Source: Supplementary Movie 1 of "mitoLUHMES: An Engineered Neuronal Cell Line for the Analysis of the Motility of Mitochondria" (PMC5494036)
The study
The authors engineer LUHMES cells, a human embryonic mesencephalic line that can be differentiated into post-mitotic neuron-like cells, to carry two fluorescent proteins. They use live fluorescence microscopy to study mitochondria in these cells, with and without neurotoxins.

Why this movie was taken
It is part of the basic description of the cell line, showing differentiated cells in a pure, low-density culture of the engineered line; no toxin treatment is mentioned. GFP (green) fills the cells and shows cell bodies and neurites; DsRed2 targeted to mitochondria (red to orange in the overlay) marks mitochondria. Single panel. The printed clock runs from about 0.5 to 612 s, compressed to about 1 min of video. The caption gives 804 DsRed2 frames, about 0.7 s apart on average, but only 3 GFP frames, so the green image is not updated continuously. Scale bar 10 µm.

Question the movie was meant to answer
How do mitochondria in the neurites behave over about 10 min?

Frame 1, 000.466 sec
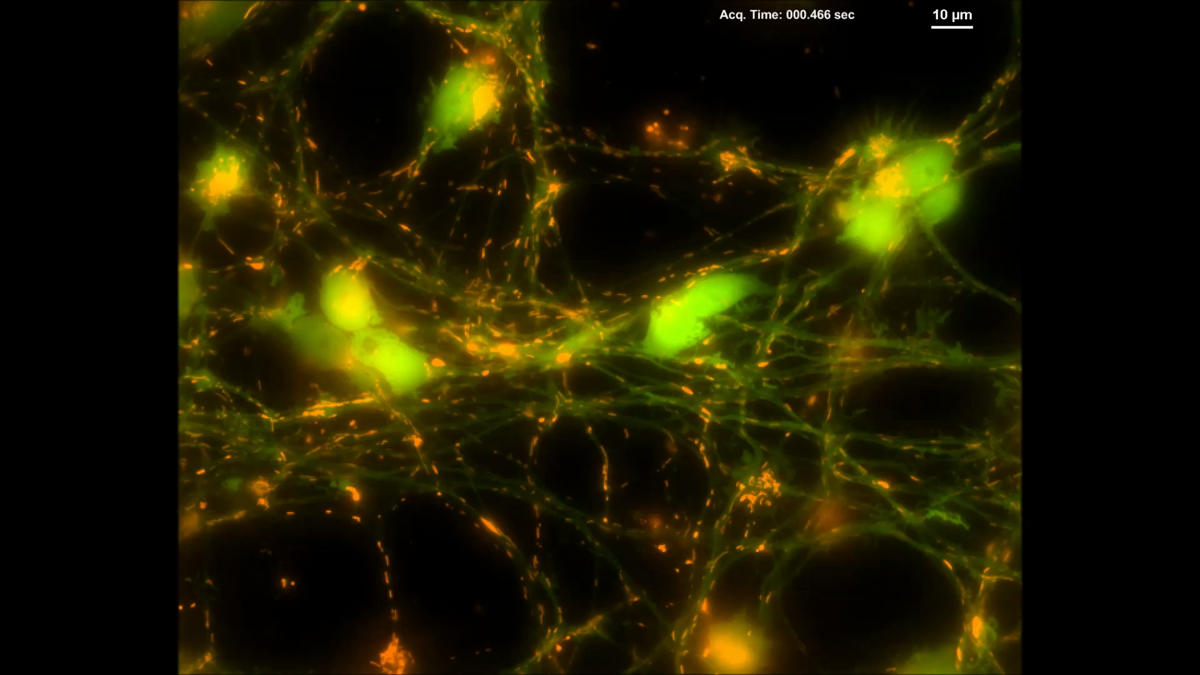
These differentiated LUHMES cells have become neuron-like, with rounded somata that send long, thin neurites into shared bundles. GFP fills the cytoplasm and outlines both, while mitochondrial DsRed2 marks the organelles that supply ATP and buffer calcium far from the soma. In neurons generally, kinesin-1, coupled through Miro and TRAK adaptors, carries mitochondria toward microtubule plus ends and dynein carries them back. Many others stay docked, so local supply depends on the balance between running, pausing and anchoring. The next ten minutes test that balance without toxin.

At the start, the network is well established: somata sit singly or in small groups, and neurites converge into a thick tract between them. Mitochondria crowd into dense perinuclear masses but lie in the neurites as separate rods and dots, mostly about 1–4 µm long and aligned with the process, often in single file with gaps. Such short, separate units suit transport and argue against a continuous axonal reticulum. Some chains of mitochondria run where GFP is barely detectable, probably in very thin or weakly expressing neurites. Frilly GFP-filled expansions along the tract may be growth cones or lamellipodia. One frame cannot separate moving from docked mitochondria, and in crossing bundles neither polarity nor the parent cell is certain.

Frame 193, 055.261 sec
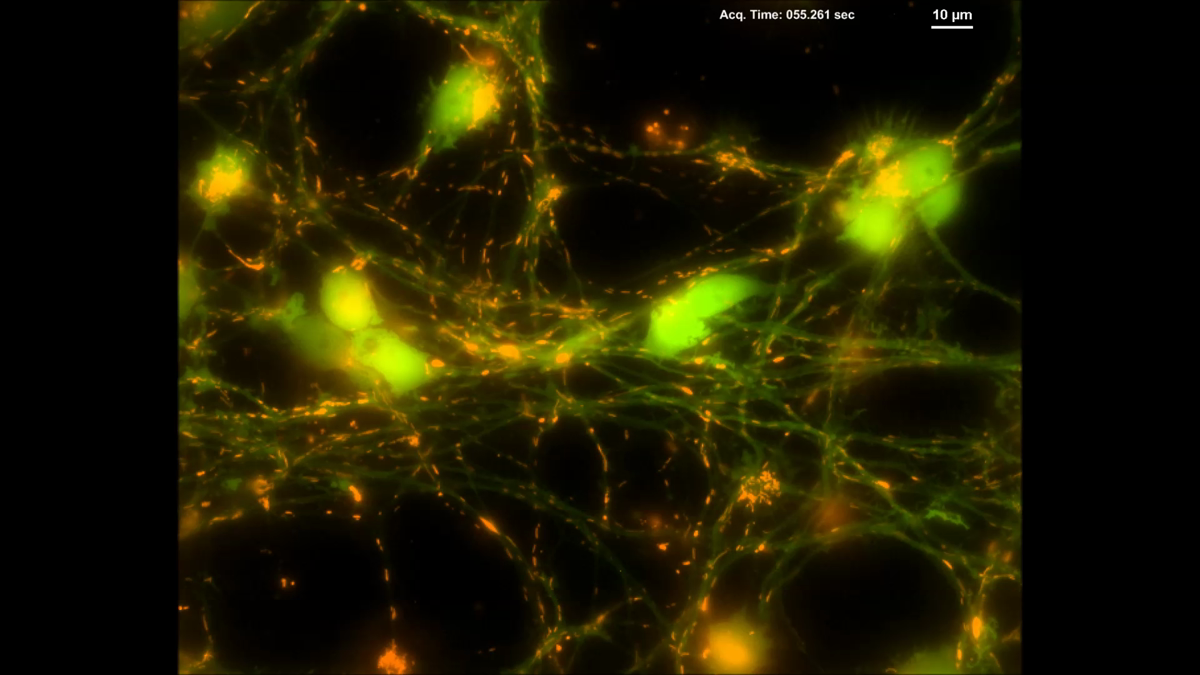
The neurites are sorting their mitochondria into units that move and units that stay. Perinuclear masses, the large bodies in the central tract and many single rods hold position for 55 s, consistent with docking, but only about two-thirds of the resolved units still occupy their starting places. Along a thin process running from near the upper soma toward the tract, a sparse stretch fills with a file of rods by about 26 s and is thinning again by 55 s. That is probably motor-driven traffic passing through, though I cannot say whether it runs outward or back.

Beside the paired somata, a compact mitochondrion sends an arm along its process from about 14 s and meets a separate rod by 20-26 s. The two part again by 34-42 s, then a continuous curved profile roughly 9 µm long has re-formed by 55 s. Contact that breaks and returns suits rods and arms sliding against each other; end-to-end contact alone does not prove fusion.

GFP is renewed at the end of this minute, and the main bundles have kept their places to within a fraction of a micrometre, so these are mostly movements inside neurites rather than of them.

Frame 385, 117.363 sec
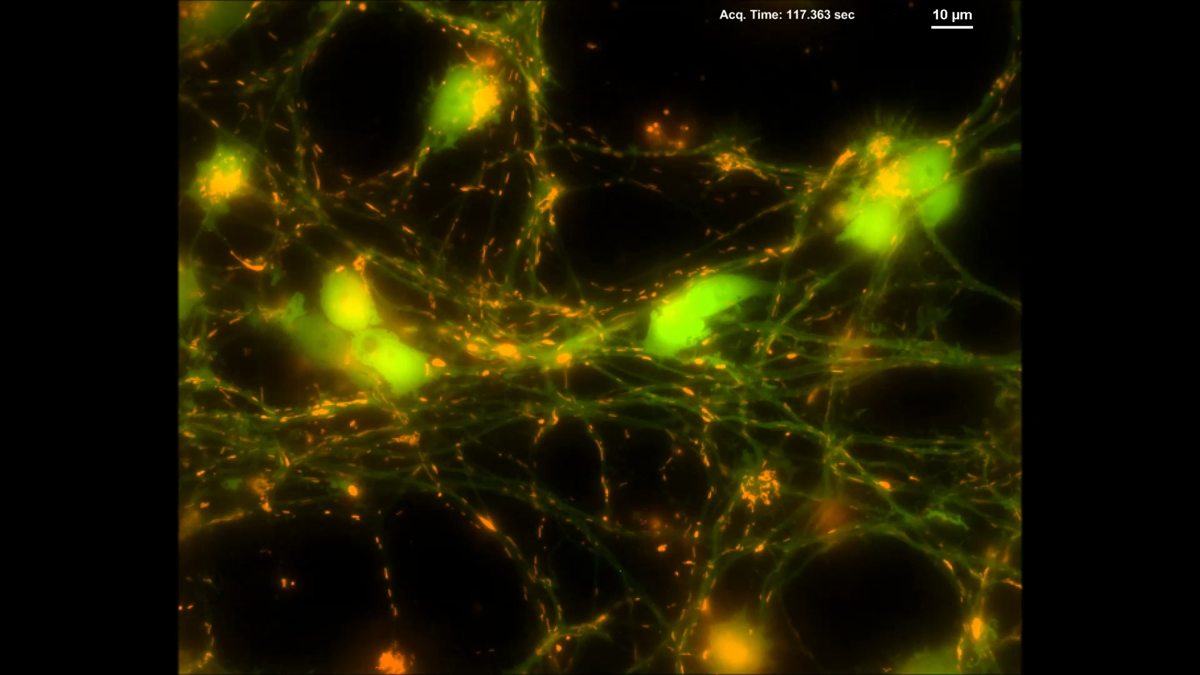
The neurites keep redistributing their small mitochondria while the largest ones stay anchored, so the mobile and docked fractions persist into the second minute. In the thin processes below the upper soma, rods gather into a nearly continuous transverse file by about 86–95 s, then leave a sparser row with a distinct rod by 117 s. That fits repeated running and pausing on microtubules, but I cannot assign a net direction. The large bodies in the central tract and the spaced units in the lower thin process barely shift.

Where neurites meet the upper of the paired somata, mitochondria lying side by side as tilted rods draw into a compact, looped cluster by about 105–117 s. They have probably bent or been pulled together by opposing motors, though overlap or fusion could look similar. The curved 8 µm profile nearby still persists, so it is more than a brief crossing, but fusion remains unproven. Near the lower tract, a mitochondrial rosette also rearranges without dispersing, showing local movement without export.

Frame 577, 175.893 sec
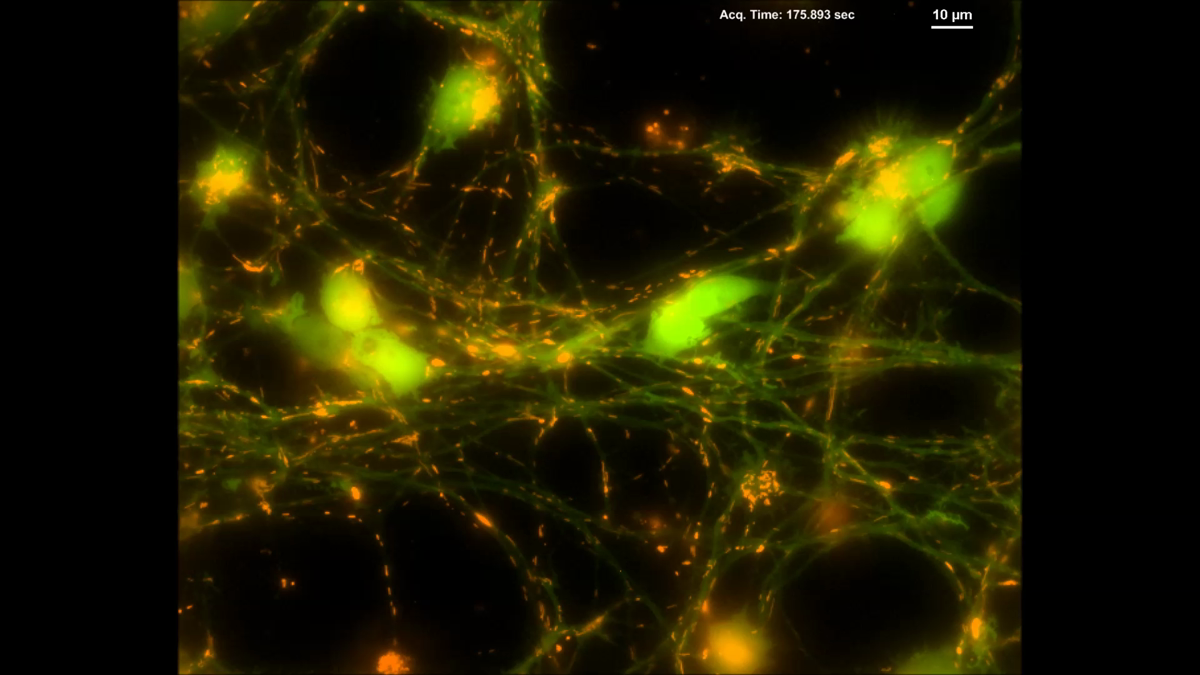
One neurite is carrying a long mitochondrion on a sustained run. An organelle about 10 µm long comes up the process that crosses the tract toward the multi-soma clump. It passes a diffuse out-of-focus mass at about 154 s and reaches the near edge of the tract by 176 s. It stays in one piece and covers about 43 µm between 140 and 176 s, a steady 1.2 µm/s with no visible pause. That is far too fast and too straight for diffusion and fits microtubule motors: kinesin-bound TRAK2 complexes average about 1 µm/s in vitro [PMC8319186]. Moving toward those somata does not make it retrograde, since the parent cell is unknown. It slides past many stationary neighbours, so long mitochondria are not excluded from transport.

At the upper paired soma, the looped cluster persists, slightly smaller. A separate rod on the soma's shoulder lengthens toward it and touches it by about 145-165 s, so the apparent band is two bodies meeting rather than the loop opening. The curved profile nearby seems shorter now, perhaps by sliding or tilting; fission cannot be shown. The large tract bodies barely move, although about a third of all units have left their places within this minute.

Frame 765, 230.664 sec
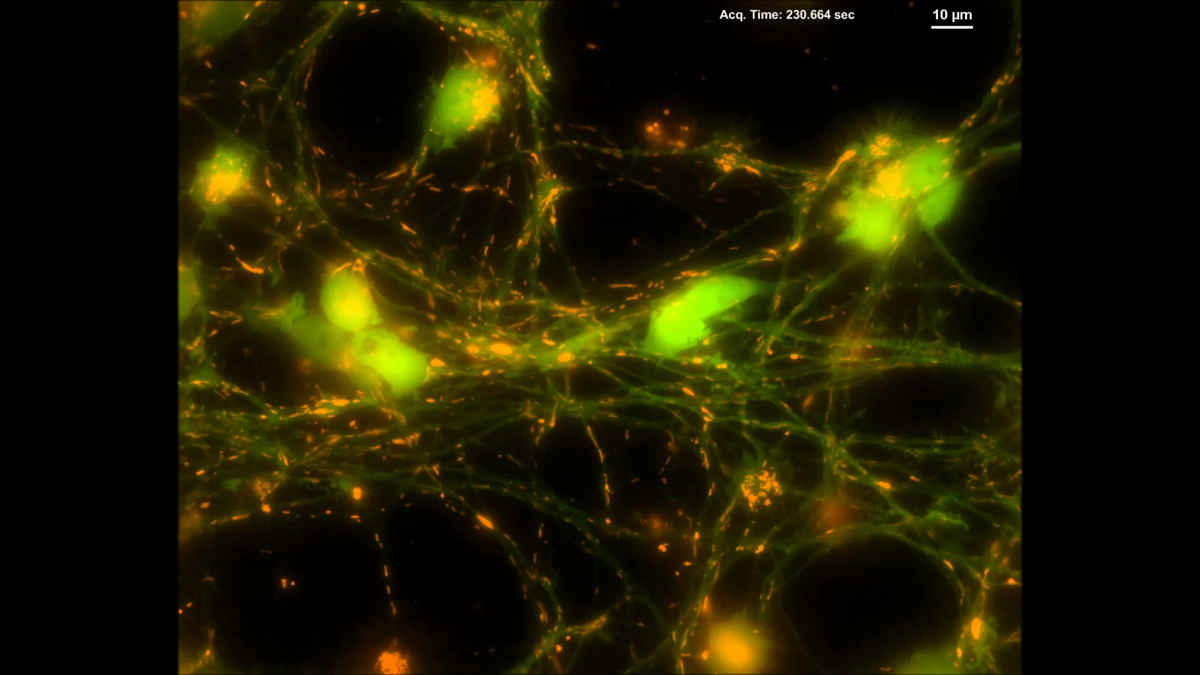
The long mitochondrion completes its run. It enters the tract by about 178 s, passes through the second diffuse mass, emerges on the far side by 186-190 s and slips beneath the edge of the multi-soma clump by about 204-208 s. Its speed hardly changes on the way, so the crossing neurites do not stop it, and its whole visible run exceeds 70 µm. Inside the clump it can no longer be resolved.

In the thin process descending from the underside of the tract, mitochondria are packed in the lower half at 200-208 s. Another rod comes down from the tract at about 211-217 s and lines up behind them by 220 s as a nearly continuous line. By 225-231 s it has slid back up, leaving gaps. Running in and backing out suits opposing motors acting on separate rods, though contact and brief fusion look alike here.

At the upper paired soma, the looped cluster is still there beside the elongated rod. Beside the curved profile, a compact mitochondrion becomes separate just beyond its outer tip by 211-231 s. The large tract bodies have now held position for almost four minutes, supporting stable anchoring.

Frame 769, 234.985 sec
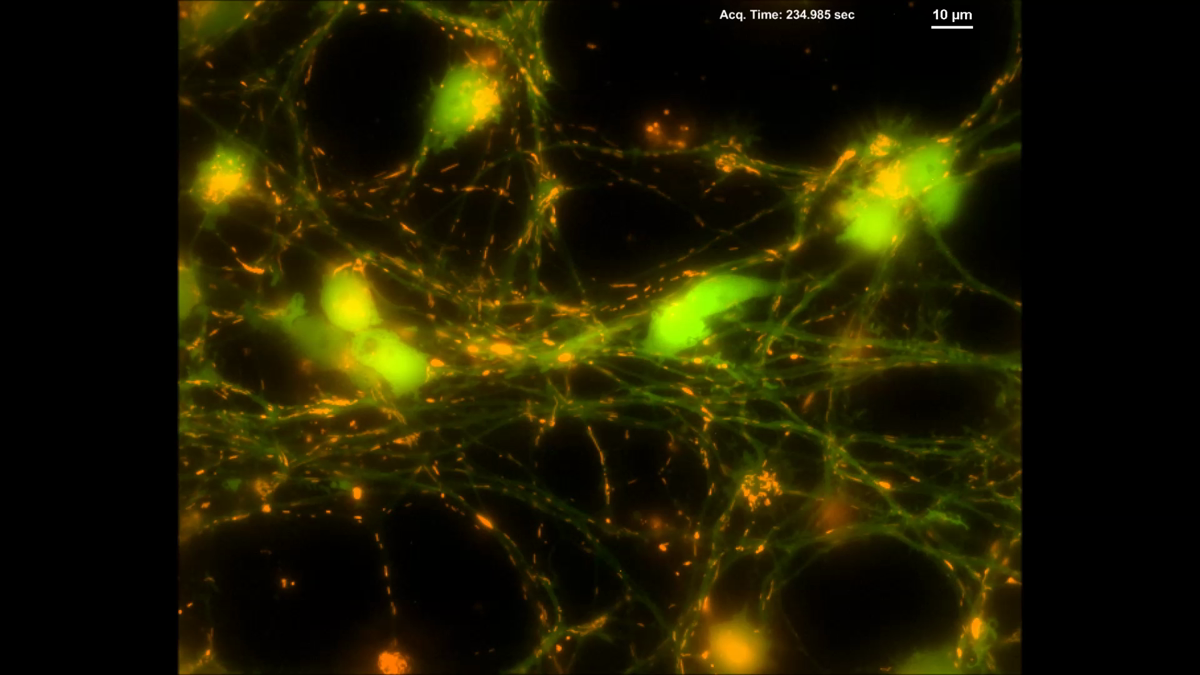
The neurons have remodelled their edges while keeping the neurite network in place. The GFP image is renewed here, about once a minute, so its change built up since about 176 s rather than over these 4 s. The elongated soma beside the central tract now tapers about 1 µm farther toward the multi-soma clump, and about 2.4 µm farther than at the start. Its area is unchanged, so cytoplasm is being redistributed, not added. Frilly margins also differ in outline, both on the tract beneath that soma and on the processes below the clump. Actin-driven protrusion and retraction would explain the frills, and traction or cytoplasm shifting into the process could draw out the soma, but neither is labelled.

The main bundles and crossings stay where they were to within about 0.2 µm, which strengthens the reading that the long mitochondrial runs were transport inside neurites, not whole processes sweeping past. Over this brief interval about 93% of mitochondria keep their places, while a few small rods travel about 4-5 µm, again near 1 µm/s. At any instant, then, only a few per cent are running.

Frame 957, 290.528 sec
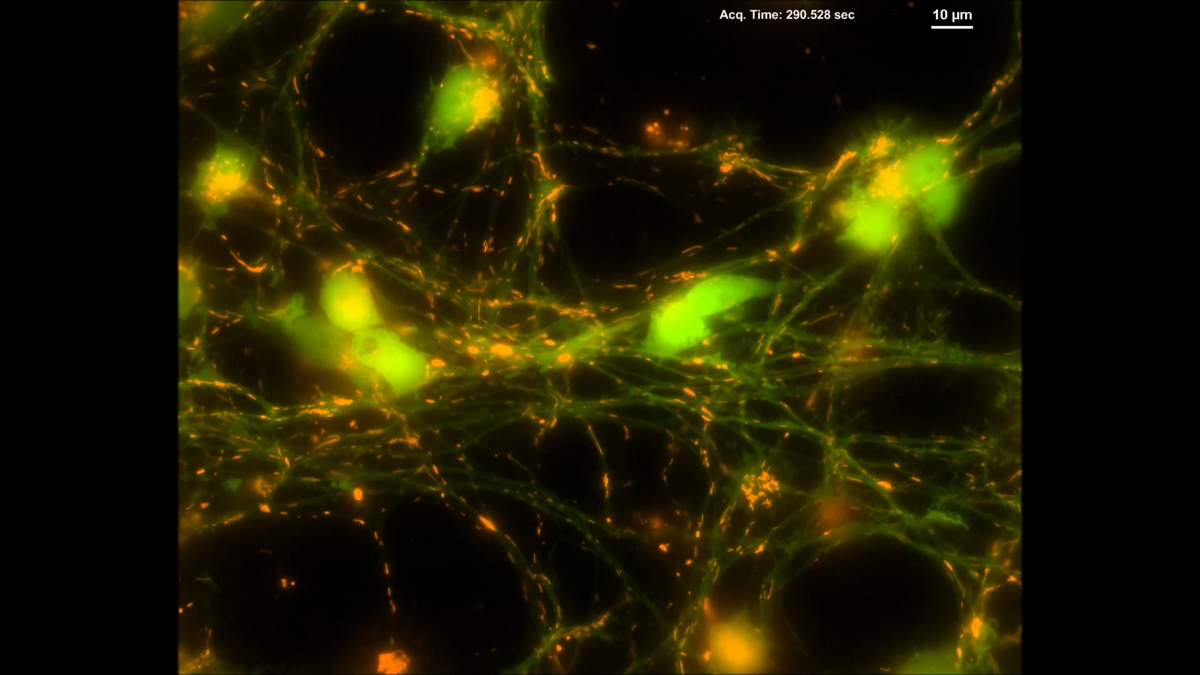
The neurons still move small mitochondria without emptying any part of the network, and single stretches of neurite lose local order within seconds. In the thin process below the tract, the mitochondria form a nearly continuous line at about 240-250 s, then bunch toward the lower half by 264-288 s. Between 288 and 291 s one rod slides back toward the tract by roughly 5 µm, leaving a bright, compact body partway down. This stretch therefore shuttles the same few mitochondria up and down, as expected of opposing motors, and the earlier line was probably rods paused end to end, though fission of one organelle is not excluded.

Beside the paired somata, a compact mitochondrion sits just beyond the tip of the curved profile at about 275 s and has moved farther out along the process by 291 s, while the profile's own arm reaches after it. Sliding or stretching of the arm would both explain this; fusion remains unproven. The rod file under the upper soma regroups again with no clear net direction.

At the upper paired soma, the loop flattens into a short bar beside the shoulder rod. The large tract bodies hold position, so anchoring has lasted nearly five minutes. GFP was last renewed at 235 s, so I cannot rule out small neurite shifts since then.

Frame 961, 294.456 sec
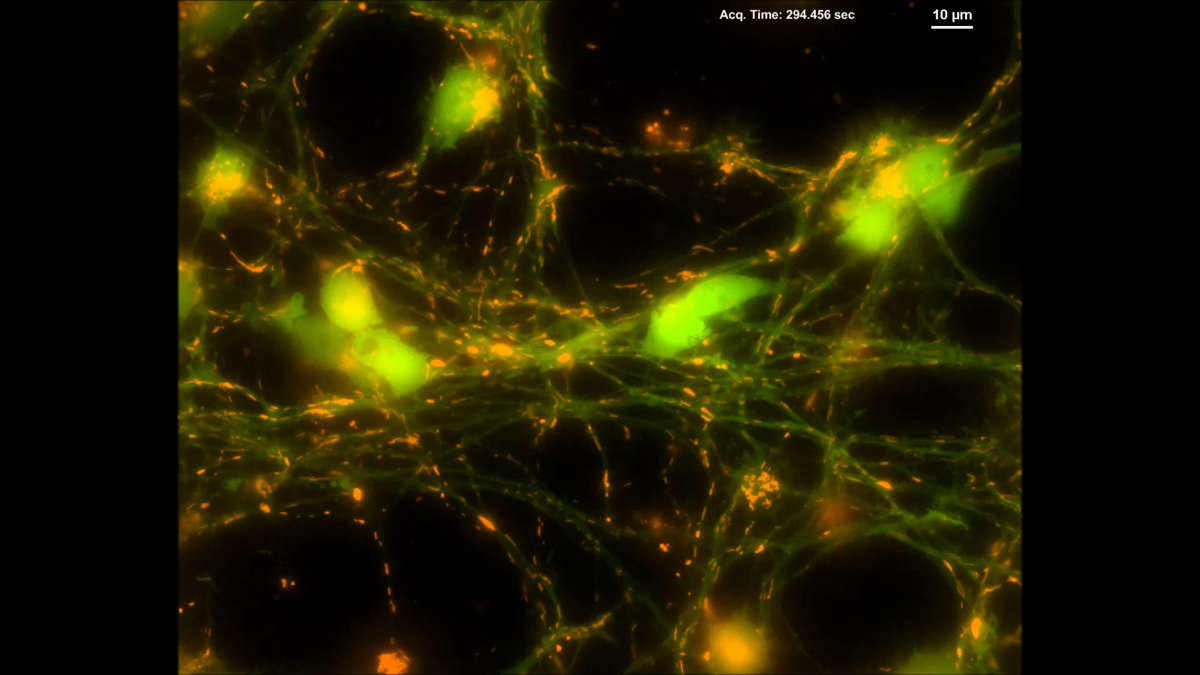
The neurons show how few mitochondria run at any moment: over these 4 s about 86% of resolved units keep their places, though a slight brightness or focus step here may hide some. The paired bodies beneath the elongated soma and the oblique rods in nearby processes stay put. They are therefore docked, pausing or moving slowly, although two time points cannot separate these states. Among the rest, several rods run about 4-5 µm, as expected at roughly 1 µm/s. A small rod just above the elongated soma slides by about 2 µm and changes its tilt while its neighbour stays put, probably a short motor-driven step or pivot.

GFP is renewed here, showing what has changed since about 235 s. The outer lobe of the multi-soma clump has spread roughly 2 µm farther out along the process leaving it, whereas the elongated soma's taper has barely advanced. Slow somal movement or cytoplasm drawn into that process would explain the lobe; neither tension nor the cytoskeleton is labelled. Main bundles have not shifted.

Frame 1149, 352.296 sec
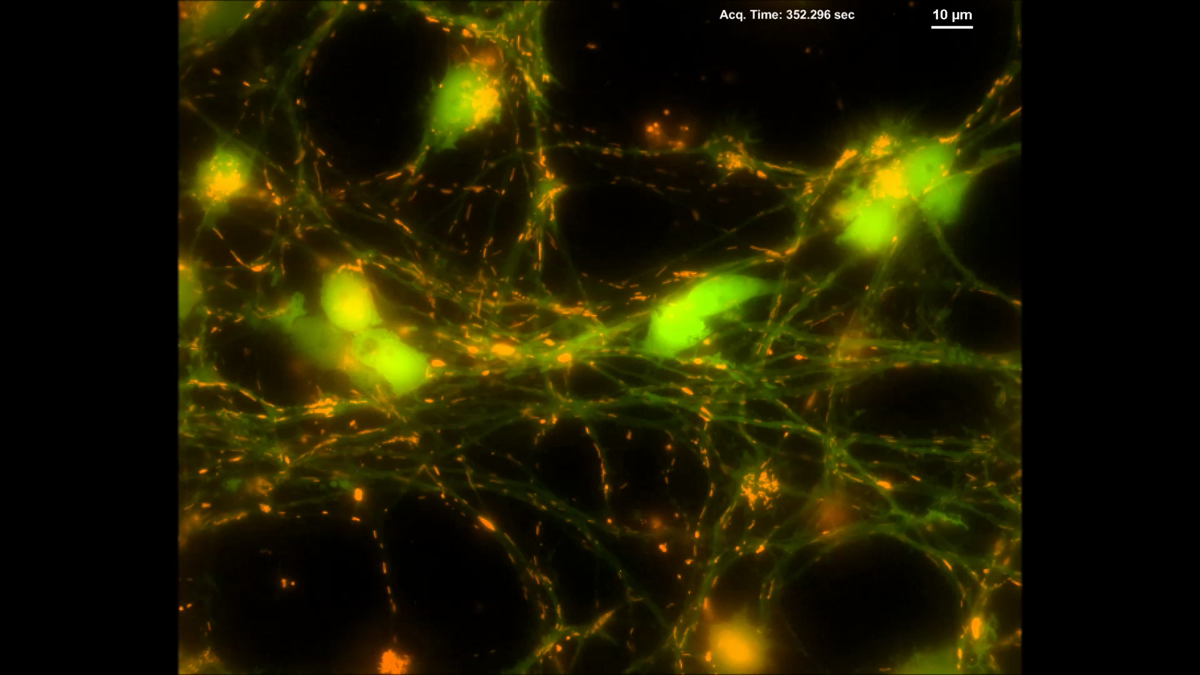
The neurons send a second long mitochondrion along the same process that crosses the tract toward the multi-soma clump. It enters at about 305 s, keeps close to 1.2 µm/s, and has reached the diffuse mass in the tract by 352 s. Same route, same direction and same speed as the first run suggest that this process carries a biased traffic, though the parent cell, and so the motor, is still unknown.

In the fan of thin processes below the upper soma, a long steep rod comes down by about 336 s and then stays to 352 s, so a run there has become a pause. With GFP not renewed since 294 s, bending of a thin process is also possible.

Beside the paired somata, the curved profile stretches along its process to about 12 µm by 343 s. By 352 s its outer part is a separate rod, with a gap behind it. Either two aligned mitochondria have slid apart or one has divided. At the upper paired soma, the flattened loop and the shoulder rod now form a continuous band. The large tract bodies still hold position after almost six minutes, alongside continuing traffic with no sign of net depletion.

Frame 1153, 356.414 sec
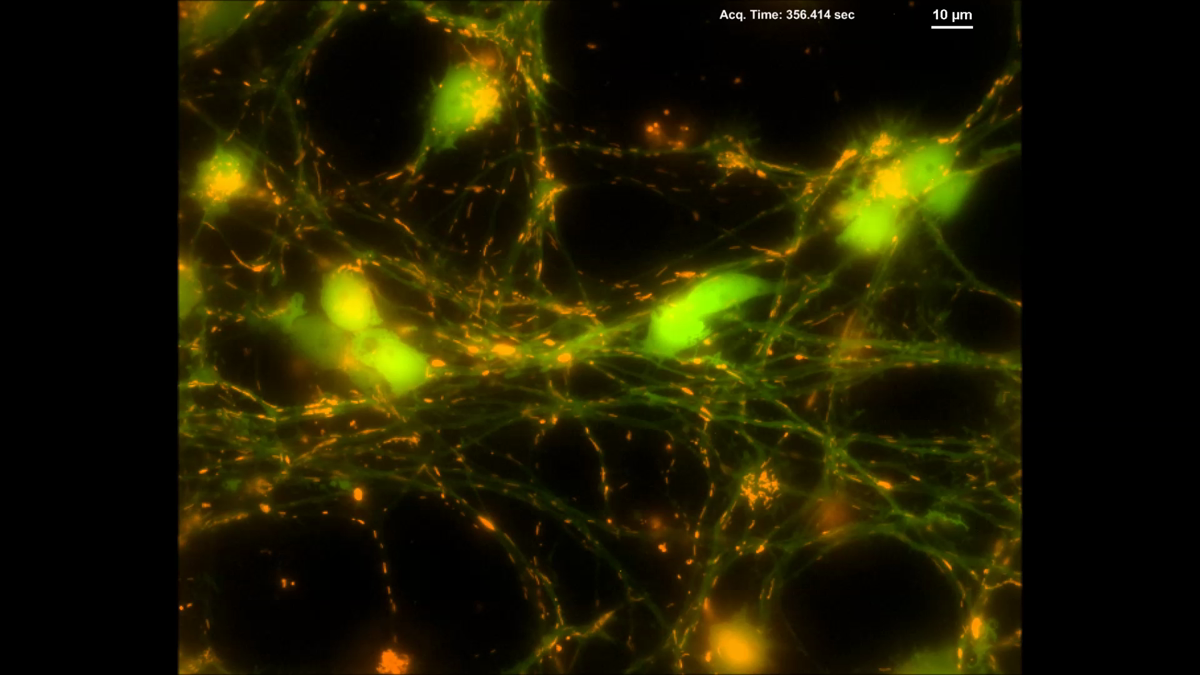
The long mitochondrion is still running while most of its neighbours stand still. It emerges from the diffuse DsRed-bearing mass between the clump and the tract, so that the mass looks drawn out and streaked toward the clump. The mass itself has not moved; the streak is the organelle sliding past it. Most thick rods above the elongated soma, the file in the oblique processes beside it and the mitochondria around the multi-soma clump keep their positions, and about 93% of all units do.

Just beneath that soma, a bright mitochondrion next to the frilly margin now has a thin extension trailing away along the process. A rod has probably slid in behind it, or its end has been drawn out along microtubules; fusion cannot be shown.

GFP is renewed here, so its changes have built up over the past minute. The elongated soma's taper has not lengthened, but the clump's outer lobe has shifted by about another micrometre. The main bundles show no clear shift.

